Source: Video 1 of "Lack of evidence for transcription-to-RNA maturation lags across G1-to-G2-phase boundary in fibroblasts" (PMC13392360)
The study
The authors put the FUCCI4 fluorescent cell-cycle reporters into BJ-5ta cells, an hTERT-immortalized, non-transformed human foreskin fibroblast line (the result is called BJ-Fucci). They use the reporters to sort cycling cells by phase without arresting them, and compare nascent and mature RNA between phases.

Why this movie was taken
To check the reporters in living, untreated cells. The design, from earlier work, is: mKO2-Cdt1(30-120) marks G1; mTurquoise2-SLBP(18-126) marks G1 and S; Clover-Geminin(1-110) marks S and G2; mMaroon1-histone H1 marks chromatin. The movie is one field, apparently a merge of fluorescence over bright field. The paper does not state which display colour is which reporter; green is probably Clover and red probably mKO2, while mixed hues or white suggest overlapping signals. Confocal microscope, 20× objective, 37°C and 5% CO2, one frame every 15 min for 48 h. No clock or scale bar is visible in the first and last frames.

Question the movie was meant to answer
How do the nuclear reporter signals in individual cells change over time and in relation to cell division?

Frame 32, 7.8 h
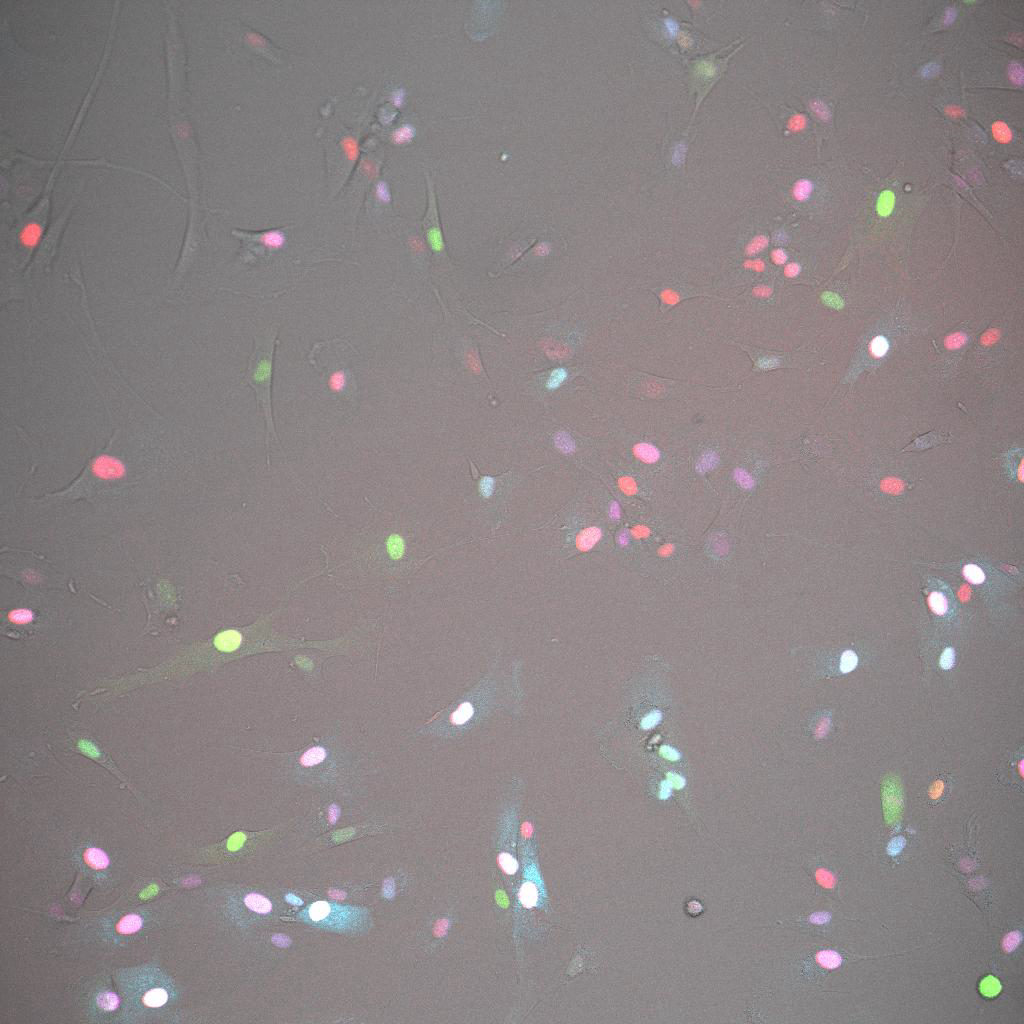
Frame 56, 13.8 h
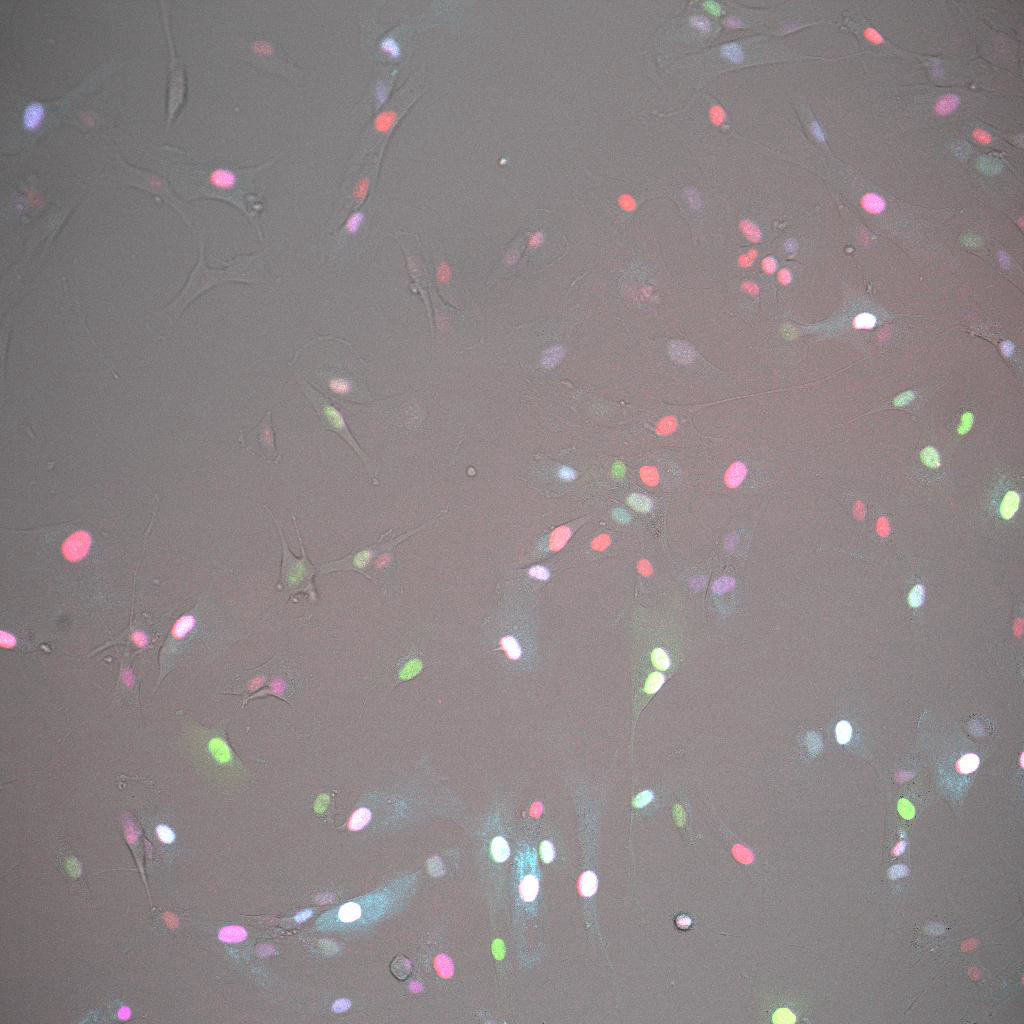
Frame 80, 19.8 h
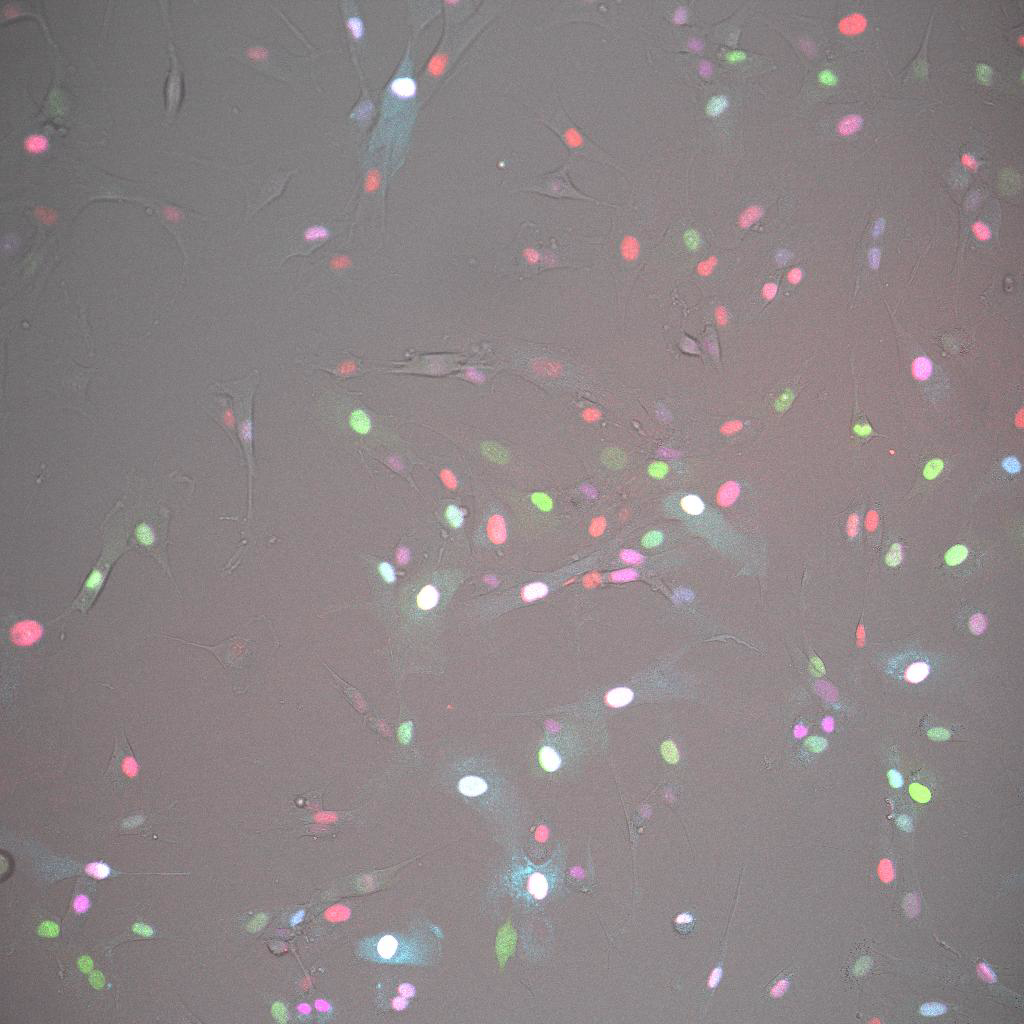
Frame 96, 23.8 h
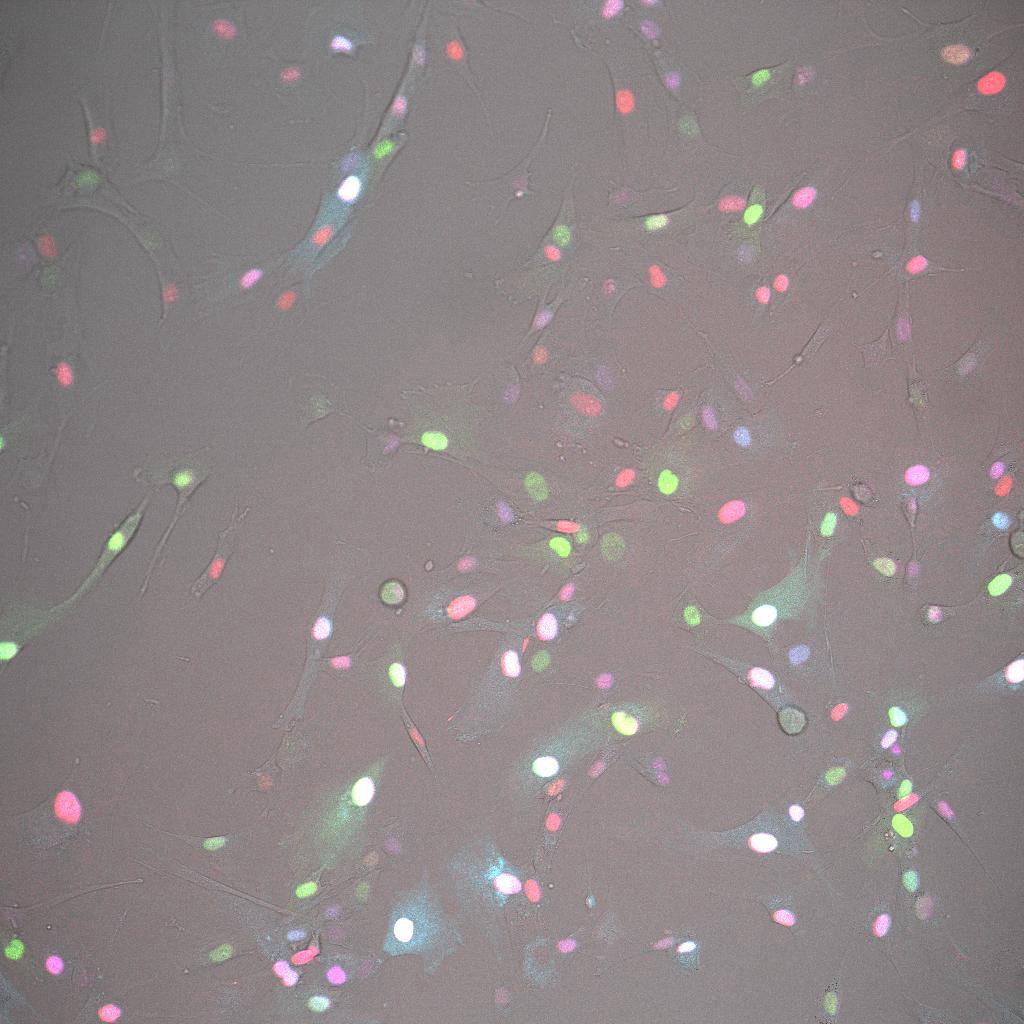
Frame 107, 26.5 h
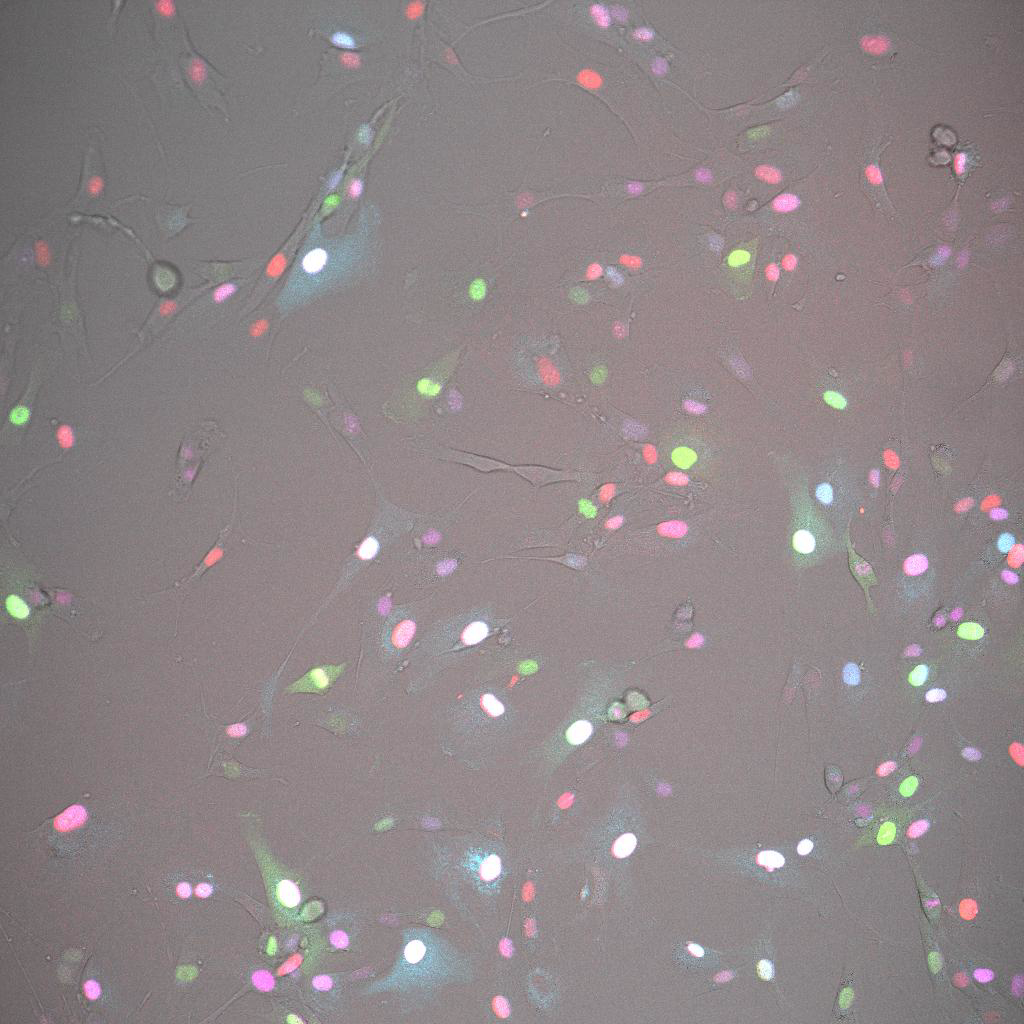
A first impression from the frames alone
An unusually large G1-like nucleus never gains Geminin in about 36 h, yet slowly gains a second G1-compatible signal. Seen: a conspicuously large nucleus can be followed from 7.8 h to about 43.8 h without rounding or division and without becoming Geminin-positive. It starts probable Cdt1-dominated and shifts gradually, mainly between about 20 and 29 h, to a Cdt1 mixture with SLBP and/or H1. Established: nuclear size often scales with DNA content, and tetraploid or senescent fibroblasts can arrest with G1 markers. Inference: it may be a 4N cell held in a G1-like state, in which SLBP or H1 reporter accumulates independently of S-phase entry. If so, the reporter ratio would vary with time spent in G1, and a sorted G1 gate would mix cycling, arrested and polyploid cells.

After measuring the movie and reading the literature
Giant fibroblast nucleus stays in a G1-like state
One fibroblast with a nucleus two to three times the usual area went at least 36 hours without dividing or switching on the S/G2 marker while its other reporter colours rose, but part of the rise came from its position in the field, and only two of four such large nuclei showed it.

What is missing comes first: nothing here measures DNA, p21, EdU or senescence, the raw channels are not available, and no second movie could be opened.

The cell itself is real. One isolated nucleus is followed without a gap from frame 32, when a 216-pixel stage jump brings it into view, until it leaves the left edge around frame 183. It does not round up or divide. Its green-minus-blue value stays between -77 and -23, against a median of +55 in Geminin-positive nuclei. Its area is above the 98th percentile and grows, though clipped red makes the amount uncertain. The 36 h is a minimum.

The colour change is real but smaller than it looks. Taking Geminin as absent, SLBP-like signal rises 3.4-fold and H1-like signal 2.7-fold. The cell also moves down the field, where other G1-like nuclei look brighter. After position correction the gains are 2.6-fold and 1.6-fold, with wide limits. A second large nucleus, followed over frames 61-193 and probably from frame 1, shows corrected gains of 2.1- and 1.4-fold and then a fall in both. The two cells' SLBP traces correlate at 0.95, so a shared cause is possible. Two other large, long-lived nuclei show no rise, so the count is 2 of 4. Among 19 smaller or similar clean tracks of 20 h or more, the SLBP-like signal rises in 9 and falls in 3. Time in G1 therefore does not by itself predict the ratio.

The rest is expected from the reporters. SLBP rises during ordinary G1 in Figure S1B. SLBP and H1 reporters come from one transcript, on a different virus from Cdt1. Accumulation of a G1 reporter after cell-cycle exit is known for Cdt1 (PMC3774768), and spontaneous G1 arrest in untreated cells is known (PMC5364389). Arrest with 4N DNA is known after damage (PMC12316910), but a flat senescent 2N cell would look the same here.

What the paper leaves out is modest. It plots only cells with two cytokineses, so non-dividers are excluded from the reporter check, and its G1 gate has no DNA limit. A reviewer raised polyploid cells; the authors conceded that scatter gating cannot resolve them and judged contamination unlikely. Such cells would probably meet the G1 fluorescence gate (inference), but four nuclei in one field do not show that the sorted data are affected. Flat-fielded raw channels with an endpoint DNA stain would settle it.

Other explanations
1. Shading, focus or a shared time-dependent change as the whole cause of the colour shift (about 25%; near certain as a part). For: position model; G correlates with y at 0.89 and 0.60; the two cells correlate at 0.95; both cyan traces fall after about 36 h. Against: corrected cyan still rises 2.62x and 2.05x; population G1-like medians do not rise; 2 of 4 large nuclei do not follow. The magenta part is the least secure: 1.63x and 1.44x with wide limits.
2. Tetraploid (4N) G1 after mitotic skipping or failed cytokinesis (about 30%, nested inside the best explanation). For: area about 2.5-3.3x the population median. Against: flat arrested fibroblasts also have large nuclei; the authors report no detectable polyploid population in parental BJ-5ta. DNA not measured.
3. Slow S entry or re-replication (about 7%). For: SLBP peaks near S entry; clipping could hide a fall in Cdt1. Against: Clover-type green never dominates; red stays near saturation to frame 183.
4. Tracking swap (under 2%): isolated nucleus, continuous size.
5. Global display change (under 3%): population B in G1-like nuclei 40 early, 34 late.

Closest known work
NEAREST: PMC3774768 (opened, passages): mKO2-Cdt1(30/120) keeps accumulating after cell-cycle exit, so G0 cells are brighter than cycling G1 cells. Same principle; differs in mouse lymphocytes and two-colour Fucci without SLBP/H1. Left as new: an example of SLBP-like and H1-like signal rising in 2 large non-dividing human fibroblasts.
PMC12316910 (opened, passages): G2-damaged RPE1 FUCCI cells skip mitosis and arrest as tetraploid G1 cells; induced, with DNA measured.
PMC3409679 (opened): senescent human fibroblasts include 36-60% 4N cells, argued mainly G2-arrested; no live reporter.
PMC5364389 (opened, passages): p21-driven G1 arrest in untreated non-transformed cells; different reporters.
PMC4977570 (opened, passages): FUCCI isolation of doxorubicin-senescent foreskin fibroblasts, Geminin-positive.
The original FUCCI4 paper was not found by the search.

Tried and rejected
Tracking swap: rejected. Global brightening: rejected by population medians. Left-edge vignetting as whole cause: rejected at matched x. Vertical shading: kept as a contributor. Flat-field from 13 nuclei matched across the frame 31-32 jump: too few to use alone. Cytoplasmic ring to tell SLBP from Clover: too weak. Cdt1:SLBP ratio: not measurable, red clipped. My first draft took stable H1 and unstable SLBP as support from the focal cell; the second cell's H1-like signal falls too, so this is withdrawn as general evidence. 'Every long-arrested nucleus gains SLBP': rejected by tracks 29, 420, 622. Automatic tracks may include identity swaps; only those in a check and the second cell in a check were viewed. A check failed and a check gave no output; both redone.

